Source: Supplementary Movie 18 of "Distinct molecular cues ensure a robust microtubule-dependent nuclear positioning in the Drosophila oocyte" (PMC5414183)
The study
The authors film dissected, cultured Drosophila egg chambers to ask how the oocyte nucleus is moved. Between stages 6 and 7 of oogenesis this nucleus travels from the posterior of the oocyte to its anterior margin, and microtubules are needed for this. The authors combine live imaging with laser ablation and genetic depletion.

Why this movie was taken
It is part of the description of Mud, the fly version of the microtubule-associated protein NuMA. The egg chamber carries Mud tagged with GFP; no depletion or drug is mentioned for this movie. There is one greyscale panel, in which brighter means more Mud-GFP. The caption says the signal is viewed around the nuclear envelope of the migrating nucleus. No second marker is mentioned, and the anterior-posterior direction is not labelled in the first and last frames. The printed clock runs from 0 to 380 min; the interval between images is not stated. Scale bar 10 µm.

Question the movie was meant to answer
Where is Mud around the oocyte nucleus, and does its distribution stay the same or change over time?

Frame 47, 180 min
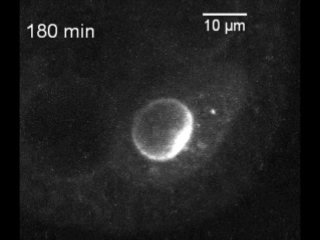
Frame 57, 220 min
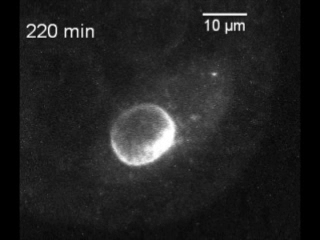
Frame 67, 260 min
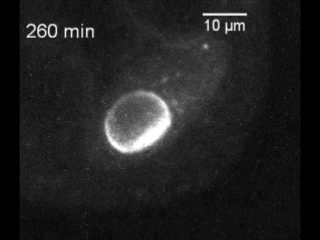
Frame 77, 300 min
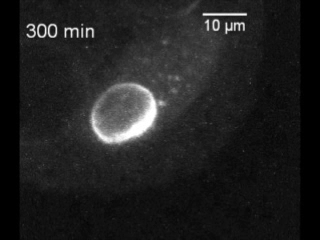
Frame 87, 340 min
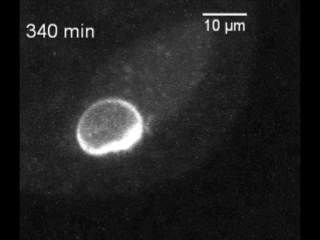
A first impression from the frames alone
The cytoplasm behind the cap seems to vanish, leaving the capped face against the oocyte edge. Seen: up to about 180 min, diffuse Mud shows several µm of oocyte cytoplasm between cap and oocyte margin. From about 240 min the edge of this diffuse signal runs into the end of the cap, and the region directly behind the cap is about as dark as the surrounding follicle layer. The cap becomes a straight band and the nucleus D-shaped over the same period. Inference: the Mud- and centrosome-rich face may be pressed close to the lateral or posterolateral cortex. Contact or confinement, rather than only pushing by centrosomal microtubules, could then flatten it. This matters because a nucleus pushed from behind should gain space on that side, not lose it.

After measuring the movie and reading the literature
Oocyte nucleus comes to lie against oocyte edge
In this one fly egg chamber the roughly 5 µm of visible cytoplasm between the Mud-rich face of the oocyte nucleus and the oocyte edge disappears at about 200-260 min, which fits the nucleus's already described journey along a membrane to its corner; whether contact then flattens that face is untested.

Two tests that would decide the cause could not be run: there is no membrane marker or z data for this chamber, and no cutting experiment on a nucleus already at the margin. What follows rests on one chamber.

The first reader saw something real. A band of oocyte cytoplasm, brighter than the follicle cells, lies between Mud cap and oocyte margin: 4.9-5.7 µm wide in 6 of 6 images at 80-180 min, 4.4 at 200, 2.9 at 220-240, and 2.0-2.6 in 7 of 7 images at 260-380. A radial measurement agrees. Cytoplasm elsewhere keeps its brightness. The remainder may be blur from a saturated cap, so closeness within about 2 µm is supported but contact is not shown. Rotation of the chamber could contribute.

The likely biology is already described. Movie 13 is the same recording with centrosomes, and Figure 4b prints it with anterior and posterior marked; the nucleus ends in the corner between anterior and lateral membranes. The paper counts 22 of 24 nuclei that hit a membrane and ride along it. Movie 11 shows the lateral version, by eye. Motion along a margin, inferred here and not tracked, need not open space on that side, so the argument against pushing does not follow.

Does contact flatten the face? It is not required: in Movie 1, one independent chamber, the posterior face is flat or concave with about 5 µm of cytoplasm behind it, and Supplementary Figure 2 shows indented nuclei rounding up after microtubule loss or ablation. In this chamber the face is nearly straight in one earlier image, at 160 min with 5.3 µm behind it.

Other measurements lean the other way. Mean face curvature falls from 0.065 per µm at 0-200 min to 0.029 at 280-380, and the strongest flattening, at 340-380 min, comes only after the gap is gone. It lags gap loss by 80-100 min, and gap and curvature are not significantly correlated, but the data are noisy and curvature rebounds at 320 and 380 min. A centrosome cause is no better shown: an outline dent lies within 2.1 µm of the cluster in 4 of 20 images, only 1.5-2 pixels deep, and the cluster measures inside the outline throughout.

Conclusion: loss of visible cytoplasm is confirmed in 1 of 1 chamber; approach to the margin is likely and known; contact as a late contributor to flattening stays open, and as its main cause is unproven.

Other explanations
1. Contact or confinement flattens the cap face. For: late mean curvature about half the earlier value; radius ratio 0.80-0.83 only after gap loss; broad straight face parallel to the margin. Against: flat face at 160 min with 5.3 µm of room; 80-100 min lag; Movie 1. As main cause about 25%; some late contribution about 45%.
2. Cytoplasm still present but hidden. Against several µm: free cytoplasm stays at 59-67 while the level beside the cap falls to 42-47; about 10%. Up to about 2 µm could well be hidden.
3. Rotation, tilt or growth changes which part of the oocyte is seen. The outline and local margin depth change strongly. No z data, not testable; about 20% as a major contributor to gap loss, and also able to affect apparent shape.
4. Saturation produces an apparent straight band. The outer contour itself changes and the two-colour version shows the same, but that is the same recording, so not independent. About 5%.

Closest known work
PMC5414183 (opened, source) is nearest. Same: nuclei contact and ride along the lateral membrane; posterior face indented, relaxing after colcemid or posterior ablation; this very recording printed in Fig. 4b. Left over: a time course of gap against face shape in this one chamber, a measurement rather than a new phenomenon.
PMC10814754 (opened by passages; 2024 review): repeats hit-then-slide, and separate attachment to lateral and anterior membranes; no contact-driven flattening in the passages returned.
Zhao et al., Science 2012: not opened; known through the source and peer review file.
PMC10883949: search abstract opening only; oocyte-follicle contact, different subject.

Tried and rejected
A check table: free margin sampled on the nucleus; replaced in a check, where circle fits before 160 min are still poor for the free side (few positions, 6.6-13.7 µm), so free-side values are quoted only from 180 min. A check: cap direction pointed off the cap late and the contour slipped on dim envelope; cap-face radius (5-10 µm to 180, 12.9 at 200, 7.6-9.8 at 220-260, 12-17 at 280-380) is rough and, taken at face value, favours contact. Convexity defects at 0-120 min come from the dim anterior envelope. Automatic gap and shape in Movie 11 failed (near-zero gap even where a gap is visible; contour jumped to internal folds); discarded, although its falling radius ratio (0.92 to 0.7) would, if believed, favour contact. Blur next to the saturated cap, nuclear motion relative to the margin, and projection versus section were not determined.

